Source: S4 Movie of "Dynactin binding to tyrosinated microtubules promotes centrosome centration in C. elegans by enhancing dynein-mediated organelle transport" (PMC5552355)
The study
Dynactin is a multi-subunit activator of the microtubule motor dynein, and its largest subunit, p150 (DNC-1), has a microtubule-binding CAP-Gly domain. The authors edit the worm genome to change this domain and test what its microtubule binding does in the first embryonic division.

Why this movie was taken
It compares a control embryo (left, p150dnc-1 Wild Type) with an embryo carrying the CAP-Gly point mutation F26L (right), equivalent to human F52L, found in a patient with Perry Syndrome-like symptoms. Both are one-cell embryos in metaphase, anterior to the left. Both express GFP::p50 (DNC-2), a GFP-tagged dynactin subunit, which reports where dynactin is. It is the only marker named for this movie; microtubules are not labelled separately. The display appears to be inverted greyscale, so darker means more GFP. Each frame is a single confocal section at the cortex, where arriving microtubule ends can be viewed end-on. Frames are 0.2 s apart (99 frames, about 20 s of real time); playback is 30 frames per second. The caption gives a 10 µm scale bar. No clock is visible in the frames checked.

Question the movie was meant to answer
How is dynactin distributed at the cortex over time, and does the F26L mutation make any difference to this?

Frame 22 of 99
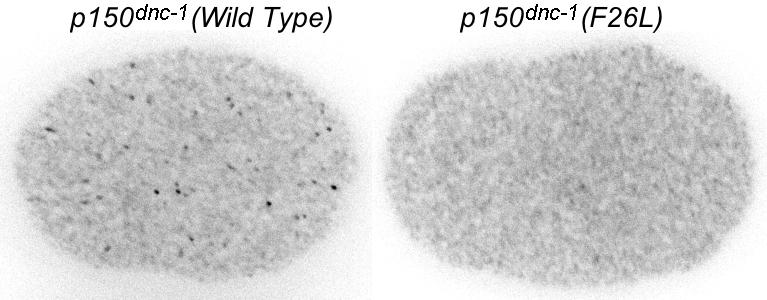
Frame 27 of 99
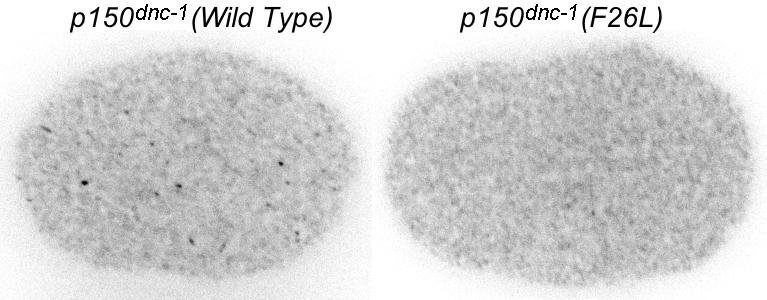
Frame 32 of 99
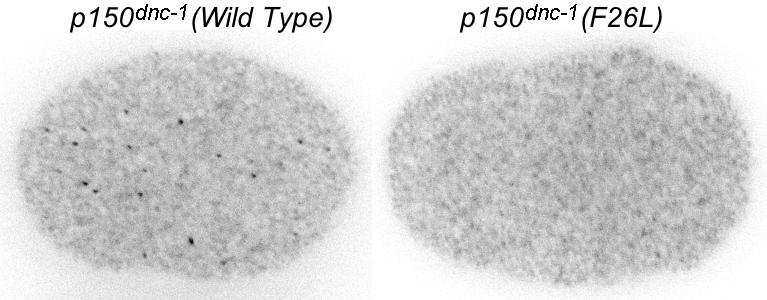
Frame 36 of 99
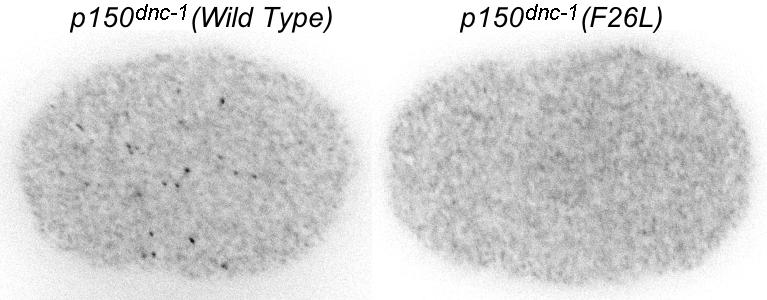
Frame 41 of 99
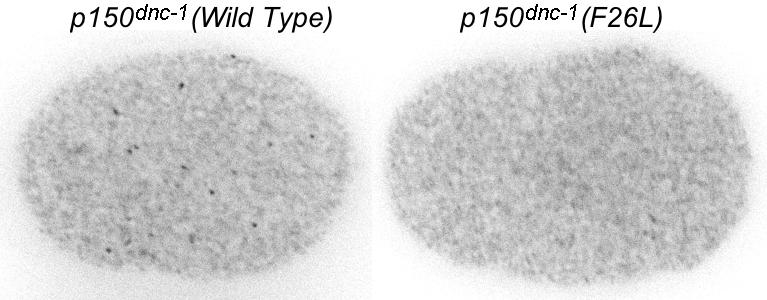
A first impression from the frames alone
One cortical site stays occupied by dynactin for nearly 4 s and reloads in place. Seen: a focus is present at essentially the same place in every sheet frame from 22 to 41. It weakens into a short streak around 27-29, becomes one of the strongest foci around 32-36, then declines by 40-41 and is absent in 43. My frame-by-frame notes treated parts of this as separate foci and missed the continuity. Established: astral ends are reported to stay at the cortex about 1 s. Inference: successive microtubule ends may use one preferred cortical spot, such as a force-generator cluster, or one end may pause and reload. Either would mean a stable capture site beneath transient foci, which 'transient ends, not anchors' does not cover.

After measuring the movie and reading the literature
Dynactin brightens twice at one cortical spot
In one dividing worm embryo, a spot at the cell surface held the motor partner dynactin for about four seconds, fading and brightening again, either because a second microtubule end landed about half a micrometre away or because one end dimmed and recovered; in two control embryos, new spots appeared beside recently faded ones more often than chance predicts, for reasons not yet tested.

First, what is untested. There is no tubulin, EBP-2 or GPR-1/2 label in this view, the images are smoothed in time, and the event is one focus in one embryo. The number of microtubule ends and the existence of a capture site cannot be settled here.

At metaphase, astral microtubule ends bring dynactin to the zygote's cortex for about 1.5 s on average. The reader's spot is real: it is tracked continuously through frames 21-41, peaks at frame 24, falls to just over half by 29, and peaks higher at 33-34, with no drift or repeated frames.

Its length is ordinary. Five of 343 control tracks last 4 s or more, and S1D Fig already plots residency with a tail to about 7 s. The reader's benchmark of about 1 s was too short for this marker.

The second brightening is ambiguous. At the dip the spot stretches, two sources fit better than one, and its centre shifts back to the upper side. That suits successive ends about half a micrometre apart (about 50%). But two sources also fit better at other times, most strongly at peak brightness, and the smoothed dip is only 26%, so one end with a fluctuating load remains close behind (about 40%). "In place" holds only to near the resolution limit.

Are positions re-used more generally? In 2 of 2 control embryos, new foci began within 3 pixels of one that ended 2.2-4 s earlier more often than shuffled positions allow: 11 against 2.3 and 16 against 5.2. Random synthetic foci did not reproduce this in six runs. The bins were chosen during analysis and pairs are not independent. The excess is absent in S4 at 4-6 s, yet persists in strict S5 at that lag and, within 5 pixels, even at 9-14 s, so uneven density may contribute there.

Nor is it shown that sites emptied between foci. Gaps were dim in 11 of 12 cases in S4, but only about 12 of 23 in S5, and 3 of 12 at its stricter threshold. Some re-use is therefore probably one end dimming and recovering. The target spot was not used at any other time, which does not suit a lasting anchor. Repeated paths below the cortex were hinted at in S1 but not S3.

The source reports residency, not site re-use, in the figures and passages examined; S2 and S4 Figs were not opened. Papers opened nearby measure contact lifetimes or pulling sites. What may be new is only the nearby-restart excess. The decisive test is unsmoothed two-colour cortical imaging with EBP-2 in several embryos, with and without gpr-1/2 depletion.

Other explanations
1. One end staying about 4 s with fluctuating dynactin load or moving in the focal plane: about 40%. For: continuous signal; residence is in the tail of S1D Fig; the paper reports considerable variation in dynactin per tip; two-source fits not specific to the dip; in S5 many re-use gaps keep signal. Against: the stretch at frames 29-31 and the backward centroid shift.
2. Lasting cortical capture site (GPR-1/2-LIN-5-dynein): under 10%, counted within the successive-ends reading. For: nearby-restart excess in 2 of 2 embryos. Against: the target site has only one track within 6 px in the whole 20 s; no anchor labelled.
3. Ends following a shared path, another way to get successive ends without a site: not resolved. For: in S1, EBP-2 events recur at the same ring position 40-60 px below the edge at 2-4 s (13 vs 7.0, 15 vs 4.6). Against: S3 control does not (2 vs 2.0, 1 vs 3.2), and a slow comet can be counted twice.
4. Uneven local density: partly possible in S5, where restarts within 5 px at 9.2-14 s were still 29 vs 17.5 (p 0.010); not in S4 (6 vs 9.4).
5. Noise, drift, fixed camera spot or frame repeats: under 1% for the target. Mutant halves give no track of 20 or more frames. S5 has one fixed 100-frame spot, excluded.

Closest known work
Nearest: PMC5552355 (opened, source): same marker and residence measurement; its tail already covers a 4 s stay. Left as new: only the excess of new foci near recently ended ones, in two embryos, cause unknown.
PMC13340844 (opened at passages): zygote cortical microtubule contacts split into short-lived (pulling) and long-lived (pushing) populations, with dynein lifetimes. Same: long-lived contacts expected. Differs: no repeat use of a position in passages read. It calls rescue of depolymerising astral microtubules rare in the cytoplasm, which argues against one end regrowing from deep inside.
PMC2924899 (opened at passages): membrane invaginations mark pulling sites in nmy-2(RNAi) zygotes, 2.5 +/- 2.7 s, with alternate growing and shrinking. Differs: weakened cortex, membrane marker, no site re-use in passages read.
PMC5071606 (opened at passages): spindle centring and microtubule cortex-time estimates; nothing on re-use found.
PMC6037482 (not opened, abstract opening only): dynein-dynactin-NuMA clusters in human cells; a related clustered-site idea.
Older cortical-residence papers were searched for but not available to open.

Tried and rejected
Centrosome-centred rings in S1 discarded: centre-tracking jitter drew false zigzags. Lab-frame rings in S1 and S3 conflict. Dip statistics too sparse. Lags under 2 s not used as evidence: one end crossing threshold splits into two tracks, and random synthetic foci also gave up to 5 vs 0.9 there.
Results that went against the reading: S4 excess at lag 6-10 frames is not significant (3 vs 1.3, p 0.16); S4 lag 21-30 shows none (2 vs 2.2). The decay is not uniform: strict S5 still shows 6 vs 1.3 at lag 21-30, and S5 within 5 px shows 29 vs 17.5 at lag 46-70. Synthetic control was built only from S4 and its tracks were slightly longer than real (mean 9.0-9.8 vs 8.4 frames; 9-13 long ones vs 5), with no matching S5 run.

